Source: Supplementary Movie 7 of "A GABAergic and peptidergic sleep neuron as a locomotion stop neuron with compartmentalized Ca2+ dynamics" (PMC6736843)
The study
RIS is a single GABA- and neuropeptide-releasing neuron known for its role in sleep. The authors use optogenetics, mutants and calcium imaging to ask what else it does in awake worms.

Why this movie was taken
It records RIS calcium in an unrestrained, crawling animal expressing GCaMP6s (green, brighter when calcium rises) in RIS. Left: original video of the head region; a motorised stage follows a pharyngeal marker, so the neuron turns and shifts in view. Diffuse gut fluorescence can also appear. Upper right: RIS extracted from each frame, reoriented, anterior to the left. Below: a drawing of RIS with nerve ring part of the axon (NR), branch (Br) and cell body (CB), false-coloured for ∆F/F0: blue to white, low to intermediate; yellow to red, intermediate to high. Far right: velocity scale (-300 to 300 µm/s) with arrow, green for forward (positive). Recordings in the study last 60 s with 30 ms exposures; this file's playback timing is not stated, many frames are duplicates, and there is no clock or scale bar. Genotype is not stated for this movie, presumably wild type.

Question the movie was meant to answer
How does calcium in each part of RIS vary over time, and is it related to the animal's speed and direction?

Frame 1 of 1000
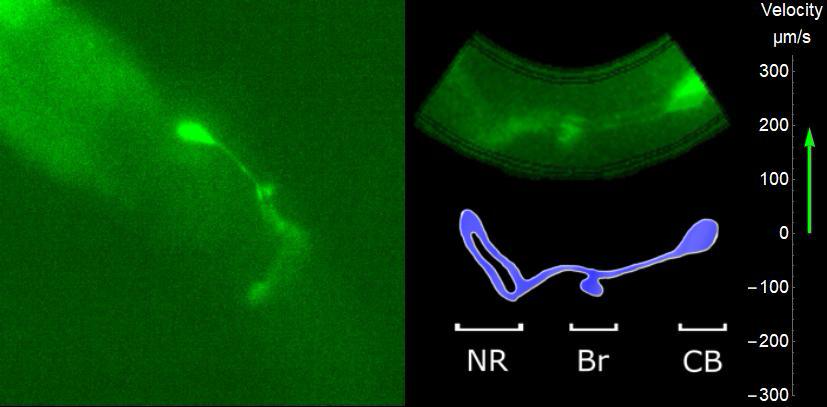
RIS is a single, unpaired interneuron in the worm's head. Its cell body lies behind the nerve ring and sends one neurite forward, which gives off a short branch and then loops through the ring, the main site of synaptic exchange among head neurons. RIS releases GABA and neuropeptides, notably FLP-11 in other work, and its strong activation is known to accompany sleep and immobility. The experiment asks whether RIS is also active in an awake, crawling worm, and whether its compartments share one calcium signal or behave separately. Local axonal calcium could drive local transmitter release without a matching rise in the soma.

At the start, the worm is crawling forward at just under 200 µm/s while RIS is quiet: ∆F/F0 is low in the nerve ring, branch and cell body alike. The soma looks brightest in the raw image, but this probably reflects its greater volume of GCaMP6s, since the normalised map shows no elevation there. The diffuse glow behind the soma is probably gut fluorescence and marks the posterior side. Low calcium during forward movement fits a neuron that is not braking locomotion, but one moment cannot establish a relationship. GCaMP6s also reports calcium with a lag, so brief changes will appear smoothed.

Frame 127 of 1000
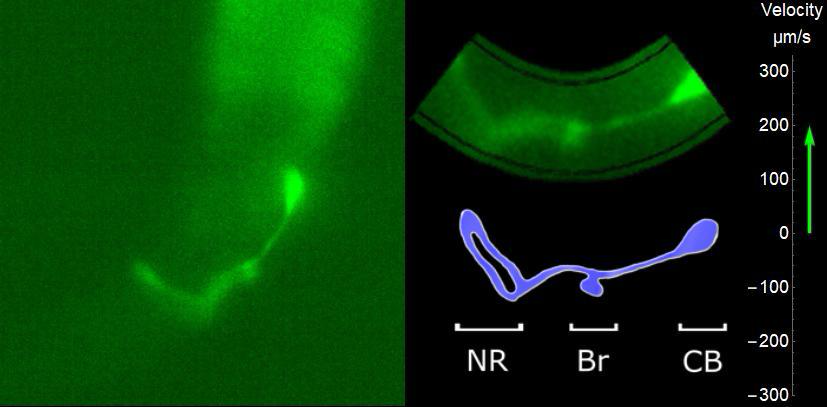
RIS has fired a brief, local calcium transient in its nerve-ring axon as the worm slowed, then returned to rest. About midway through the interval, ∆F/F0 in the nerve ring reached intermediate-to-high levels while forward velocity fell from roughly 260 to about 75 µm/s; the soma and branch rose only slightly. As the worm regained about 240 µm/s, the axonal signal faded, and now all compartments are low at just under 200 µm/s. The ring also brightened in the raw image, compared with the first frame in a similar head posture, so geometry alone is an unlikely explanation.

The compartments are therefore not locked together. Calcium probably entered through channels near the axon's synapses, where it could trigger GABA or peptide release without strongly engaging the soma. Whether RIS causes the slowing or receives a signal about it cannot be told from this one event. The branch also rose separately during fast forward movement, but this patchy signal could partly be motion or focus noise.

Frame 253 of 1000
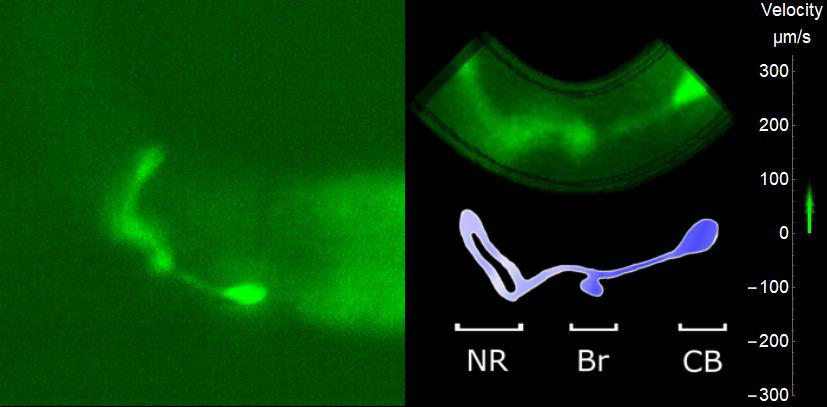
RIS has fired a second, stronger transient in both nerve ring and branch, and it began during a pause, before the main reversal. The ring stays low during fast forward crawling (up to about 290 µm/s), and is still low as the worm brakes and first drifts backward at about -65 µm/s. Only when velocity hovers near zero does the ring climb, within a few frames, from low to high, with the branch rising alongside it. The worm then backs up to about -235 µm/s. By then the ring is declining, fastest in its loop, while the branch peaks as backing accelerates and stays high until the reversal fades. Ring and branch also brighten in the raw image while the head posture barely changes, and the soma stays low in the normalised map. Now the worm moves forward at about 80 µm/s, and the branch has returned to low while the ring is still fading.

The earlier slowing raised mainly the ring, so the branch may be recruited by an additional, reversal-related input, although its rise during a forward run in this interval weakens that link. The ring's rise follows a brief backing but precedes the sustained one, so it fits the pause better than the reversal. RIS could be helping to hold the pause or reporting the change of motor state, and GCaMP6s lag leaves the exact order uncertain.

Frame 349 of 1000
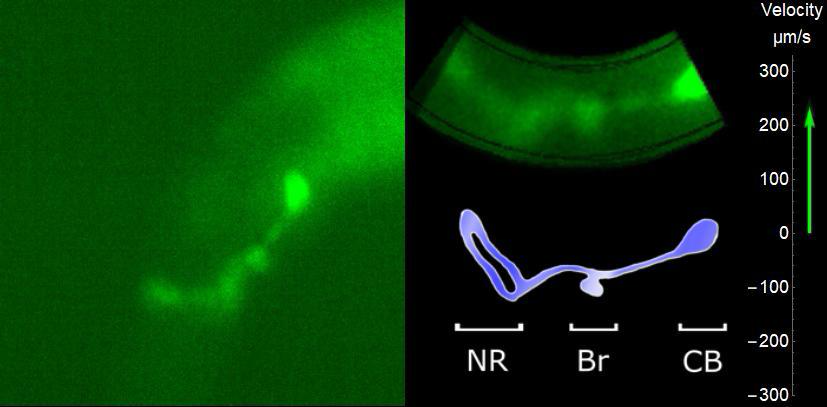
RIS stays mostly quiet while the worm crawls forward through this interval, and no reversal or full axonal transient is seen. The residual nerve-ring signal clears after the last reversal, consistent with calcium extrusion and slow GCaMP6s decay. The worm slows gradually from about 210 to 55-60 µm/s, yet the ring stays low. Slowing alone is therefore not enough to produce a visible ring transient, which weakens the link suggested by the first event. RIS may need a sharper stop.

The branch behaves differently on the normalised map: it climbs from low to intermediate-to-high as speed passes from about 205 to 150 µm/s, falls back, then rises again near 190 µm/s. In the raw image the branch does not brighten during the first of these rises; instead the head swings out of a bend and the neurite folds, moving the branch along the measured path. These rises therefore probably owe more to head bending than to calcium, and they should not be read as branch activation, although a small local input cannot be excluded. The ring's far tip rises mildly during a dip to about 150 µm/s without the rest of the loop, and the soma remains low.

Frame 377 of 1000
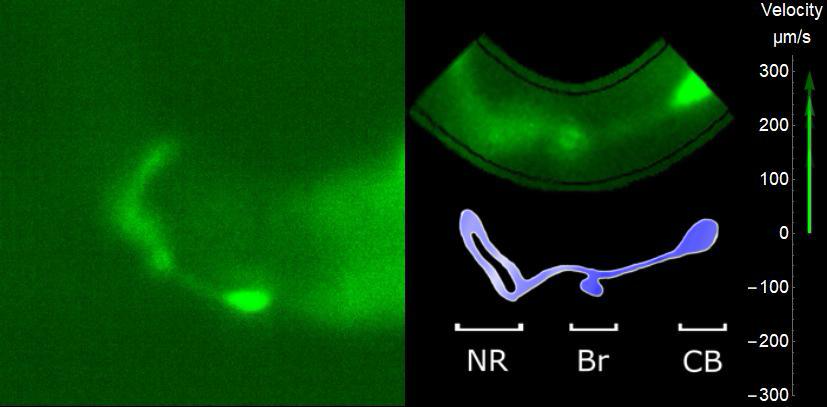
RIS shows a weak rise confined to the nerve ring as the worm abruptly slows, without reversing. The ring is low as the animal speeds up to about 300 µm/s, then reaches intermediate ∆F/F0 as velocity drops to about 165 µm/s. It is already partly fading when speed falls further, to around 100 µm/s or less, and remains slightly raised now that the worm is back to about 250-300 µm/s. Slow GCaMP6s decay could explain that remainder.

This partly restores the link with slowing: the earlier slowing without a ring response suggests that RIS may respond to how sharply the worm decelerates, or to an input that accompanies only some decelerations. The response is much smaller than at the pause before the reversal, and the head swings into a new bend as it occurs, so better focus on the axon could contribute. The branch falls to low while the worm accelerates and stays there, so it does not share the ring's signal. The soma stays low too.

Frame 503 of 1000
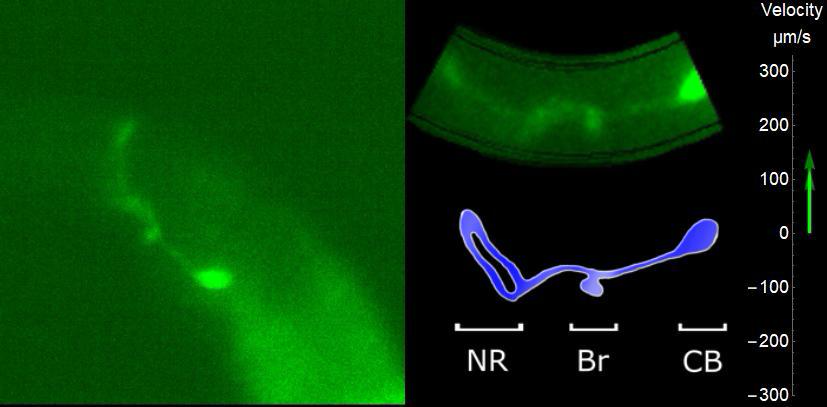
RIS settles back to rest in its nerve ring during a sustained forward run, and the worm does not visibly reverse. The small rise left from the last deceleration clears, consistent with calcium removal and slow GCaMP6s decay. The ring then stays low as the worm crawls at roughly 150-260 µm/s, and it is still low now that speed has dropped to about 120-150 µm/s. This again shows that moderate slowing need not engage the ring, although a lagging response could still follow.

The branch reaches intermediate-to-high ∆F/F0 just after a brief dip in speed to about 130 µm/s, while the ring is declining, and smaller rises recur about every 50-55 frames, in step with the head swings. In the raw image the branch is no brighter at the first of these peaks than shortly before it, but it has shifted along the folding neurite. The rhythm therefore probably reflects head bending acting on the measurement, with any local calcium entry being small. The soma's mild rise, near 210 µm/s, is also unconvincing: it looks larger while the axon blurs, suggesting that the focal plane shifted rather than that the whole neuron depolarised.

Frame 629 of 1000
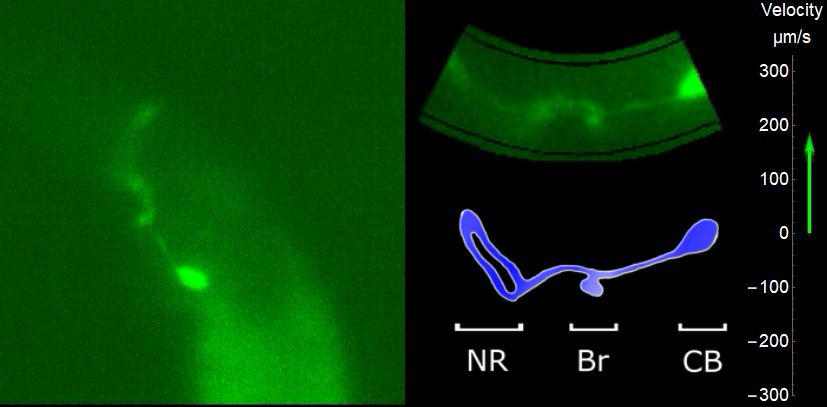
RIS produces a weak calcium rise in its nerve ring at the low point of the slowing, then returns to rest as the worm keeps crawling forward. Speed falls further, to about 90 µm/s, and ring ∆F/F0 climbs to just below intermediate there and as the worm begins to recover through about 105-135 µm/s. It fades over the next head swing and stays low at about 160-250 µm/s. The rise thus accompanies a deeper slowing than the milder ones that left the ring silent, although an earlier gradual slowing went lower without a response. It remains far weaker than at the pause before the reversal. The axon also comes into sharper focus as the ring brightens, in nearly unchanged posture, so part of the rise may be optical.

The branch is low while the ring is raised, and reads slightly higher each time the head passes between opposite bends. This rhythm matches the undulation of forward crawling. It could be input related to head bending, but a repeating change in the position of the folded neurite is the simpler reading. The soma stays low.

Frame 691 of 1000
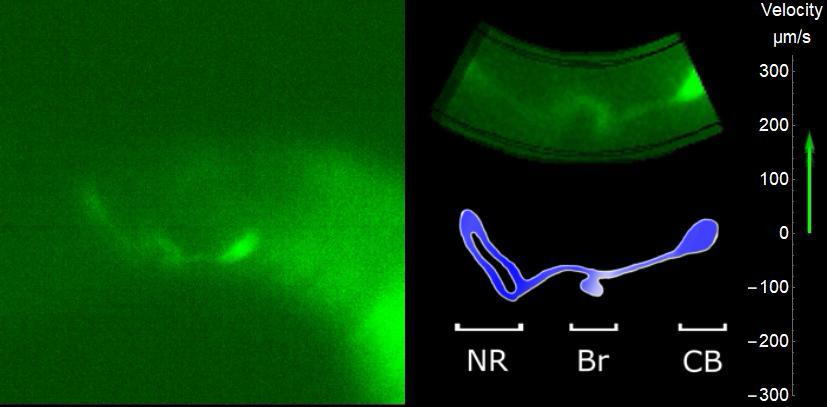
RIS stays quiet in its nerve ring and soma while the worm keeps crawling forward, and only the branch reading shows a brief rise. Speed falls from about 250 to 180 µm/s, partly recovers to about 210, then dips to about 135 µm/s, with no ring response. Mild decelerations within a forward run therefore do not reliably recruit the ring.

The branch reading climbs from low to intermediate as the head swings back from a bend, peaks near the speed dip, and is already declining at about 180 µm/s. It repeats the rhythm of the earlier forward runs. In the raw image the branch is slightly dimmer at the peak than just before it, and no brighter than in the previous note's frame, while the neurite is strongly folded and brings the branch closer to the soma. Head bending therefore probably explains most of this rise, and local synaptic input to the branch is not needed. Either way, the branch is not following the ring.

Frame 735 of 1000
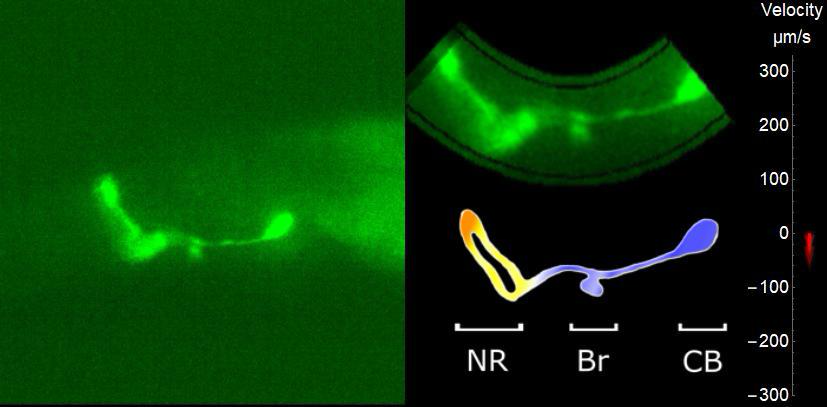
RIS has fired a strong calcium transient in its nerve-ring axon as the worm comes to a stop. The worm first slows from about 190 µm/s and backs up briefly, reaching about -165 µm/s, yet the ring stays low. It moves forward again at about 115 µm/s, still without a ring response. As the worm then brakes from that speed, the ring begins to rise, reaching intermediate ∆F/F0 only as velocity nears zero. It is now high, most at its far tip, as the worm drifts backward at about -50 µm/s. The ring is far brighter in the raw image than during the brief reversal, while the soma stays low in the normalised map, so sharper focus alone is unlikely.

Backward movement by itself therefore does not promptly recruit RIS. The sequence repeats the earlier strong event: a brief backing with a silent ring, then a transient at a near-standstill. A stop-related input is plausible, and local GABA or peptide release could help hold the stop, but a delayed response to the brief reversal cannot be excluded. The branch rises only slightly, unlike in the earlier event, where it rose with the ring.

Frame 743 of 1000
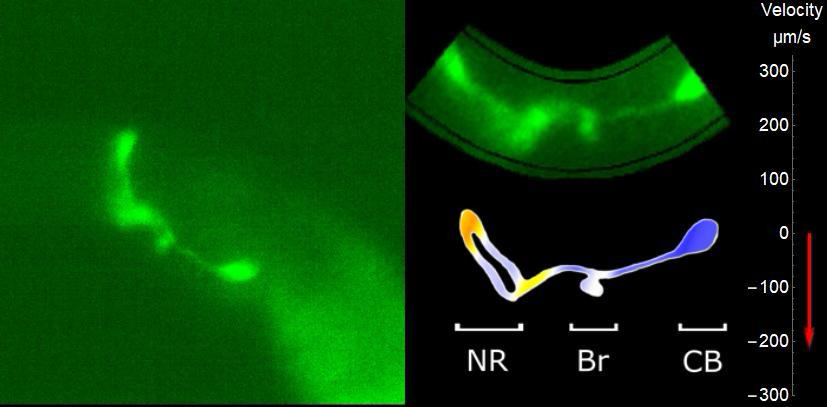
RIS keeps its axonal calcium high as the worm passes from near-standstill into a full reversal, speeding up backward from about -60 to -215 µm/s. The stop in my last note was therefore a turning point into backward crawling, and RIS activity at this level did not hold the worm still. Released GABA or peptide could still be slowing the animal or helping to end the reversal later, but neither is visible yet.

The ring's signal becomes uneven: its far tip peaks early and stays high, as does the end nearest the branch, while the loop between them falls to low-to-intermediate ∆F/F0. Local calcium clearance is possible, but the head is bending and the loop is blurred, so focus may contribute. The branch climbs from low to intermediate as backing accelerates, repeating its recruitment in the earlier large reversal. This revives a possible reversal-linked input there, with the same focus caveat. The soma stays low.

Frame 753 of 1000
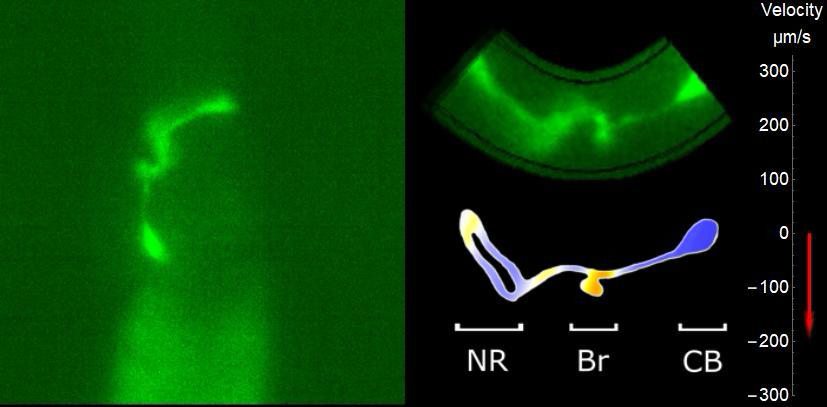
RIS's nerve-ring calcium declines while the worm continues to reverse, and the branch now reads higher than the ring. Ring ∆F/F0 falls from high to intermediate at the far tip, and the end nearest the branch also fades. The branch holds at intermediate until backing peaks near -225 µm/s, then climbs quickly to high as the worm eases to about -190 µm/s. The soma remains low.

The ring therefore peaked around the stop and the turn into reversal, and the branch followed during sustained backing, as it did in the earlier large reversal. The neurite between them stays lower than the branch, so a simple spread from the ring is less likely than separate local calcium entry, probably through different synaptic inputs. The size of the branch's rise is doubtful, however. The branch brightens by only about 15-20% in the raw image, and the head is swinging through the same folded posture that raises its reading during forward runs. Some local calcium entry is likely, since the branch is clearly brighter than before the stop, but its sudden jump is partly a bending effect. The slight slowing is too small to credit to RIS output.

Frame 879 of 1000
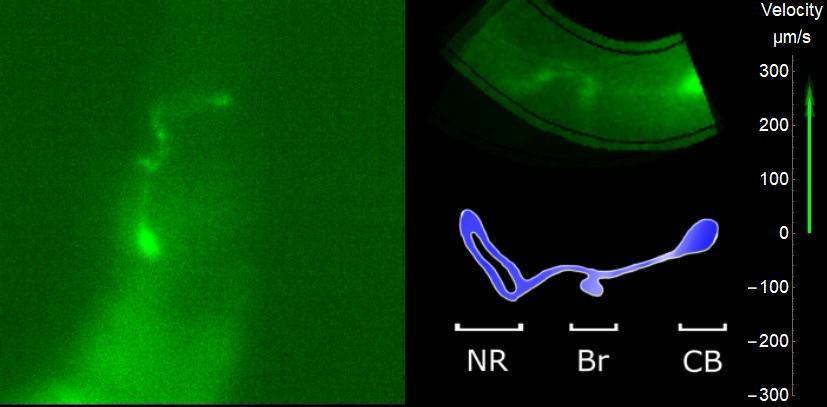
RIS returns to rest as the worm ends its reversal and crawls forward again. The branch reading falls from high to low while the worm is still backing, as the reversal slackens from about -190 to -100 µm/s, and by the time the animal moves forward at about 185 µm/s the ring is only faintly raised. In the raw image the branch dims more gradually, staying fairly bright until forward movement resumes, so the abrupt fall is partly the head swinging out of its folded posture. Calcium entry has probably stopped, leaving extrusion and buffering to clear the signal. RIS output could have helped end this reversal, but the timing cannot separate that from input simply ceasing.

The worm then slows to about 75-80 µm/s with no clear ring response, and accelerates to about 300 µm/s or more with RIS quiet, again showing that a gradual slowing within a forward run is insufficient. The head is now back in nearly the posture of the reversal, yet the ring and branch are much dimmer in the raw image. Calcium was therefore genuinely raised in both compartments during the reversal, even if bending exaggerated the branch's peak. The soma's slight unevenness is within its usual flicker.

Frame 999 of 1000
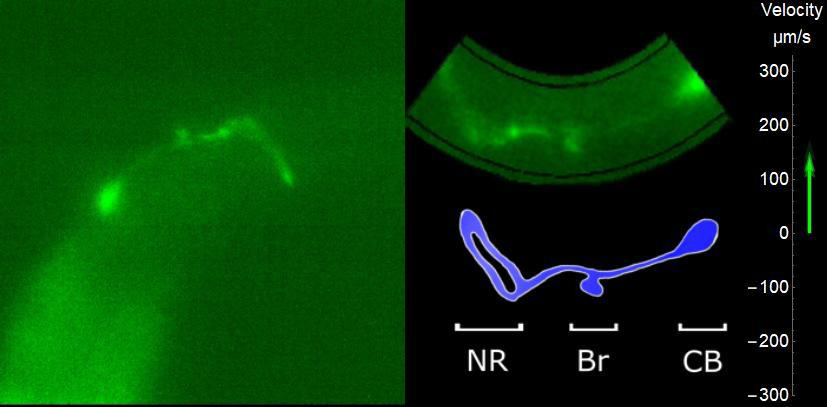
RIS fires one more nerve-ring transient, this time as the worm brakes almost to a halt and then resumes forward crawling without a sustained reversal. The ring is low during the fast run at about 300 µm/s or more and has risen only slightly once speed has fallen to about 60 µm/s or less. It reaches intermediate ∆F/F0, and intermediate-to-high at its far tip, with velocity around zero and only a momentary backward drift of about -40 µm/s. The axon brightens in nearly unchanged posture while the soma does not, which argues for local calcium entry rather than a focal shift.

The ring is fading by about 160-190 µm/s and low again after a second slowing, to about 65-90 µm/s. Stopping therefore seems to recruit the ring better than mild slowing, and no sustained reversal is needed. The branch rises only modestly, fitting its stronger recruitment during long reversals. Calcium peaks after most of the braking, so RIS might stabilise the stop, but GCaMP6s lag and correlation alone cannot show that it causes it.

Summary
RIS is a single head interneuron that releases GABA and neuropeptides. In this awake, crawling worm, its nerve-ring axon signalled largely without its soma. The file has no clock, so times are frame numbers.

At frame 1 the worm crawled forward and RIS was quiet. The nerve ring then showed a transient during strong slowing (around 61). A larger transient in ring and branch began at a near-standstill (219-225), after a brief backing and before a sustained reversal, and the branch peaked as that reversal accelerated (231). Forward runs followed, with only weak ring rises (around 361 and 511).

The second large sequence began near 729, when the ring rose as the worm came to a stop, again after a brief backing. The ring stayed high into the reversal (743), then faded as the branch reading peaked (753). RIS was at rest again by 879. A last ring transient accompanied a near-halt (around 927). The soma stayed low throughout on the normalised map. Local calcium entry could allow transmitter release from the axon without strong activation of the soma.

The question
The movie answers the question partly. Calcium varies by compartment: in the strong events the ring is high while the soma stays low. The four clear ring transients accompany strong slowing or a near-standstill (around 61, 221, 735, 927), and the ring is usually low in fast forward runs and in brief backings (209-215, 705-713). Branch calcium is highest in the two sustained reversals (231, 753) and modest at the halt without one (927).

The relationship is not one-to-one: several slowings within forward runs (289, 683, 803) drew little or no ring response. With one animal, few events and GCaMP6s lag, the movie cannot show whether RIS causes stopping or follows it. Other work discussing these ring transients reports that ablating RIS reduces locomotion pausing, which supports an active role [PMC7053779].

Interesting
1. In both large sequences the ring peaked around the standstill and the branch later, during backing (221 then 231; 737 then 753). Stop-related and reversal-related inputs may reach different sites. Confidence is moderate: the order was seen twice, but in the first the branch also rose with the ring, and in the second head bending exaggerated its peak. Silencing reversal command interneurons such as AVA during RIS imaging should reduce the branch signal selectively.

2. The branch reading also rose during forward runs without the ring (around 103, 153, 273, 389, 683), repeating roughly every 45-65 frames. From 250 to 690 it followed the head swing closely. In several of these rises the branch did not brighten in the raw image but shifted along the folded neurite. A bending effect on the measurement is therefore the likelier cause, and head-bend input to the branch has low confidence. Co-expressing a calcium-insensitive red protein and measuring ratios against head angle would test this.

3. The ring's far tip was highest in all four clear transients, with the loop between its ends peaking later in the first (61 then 71). Calcium channels or inputs may be concentrated at the tip. Confidence is low to moderate, because the loop was often blurred. Fast volumetric imaging, with tagged channels and synapses, could map the site.

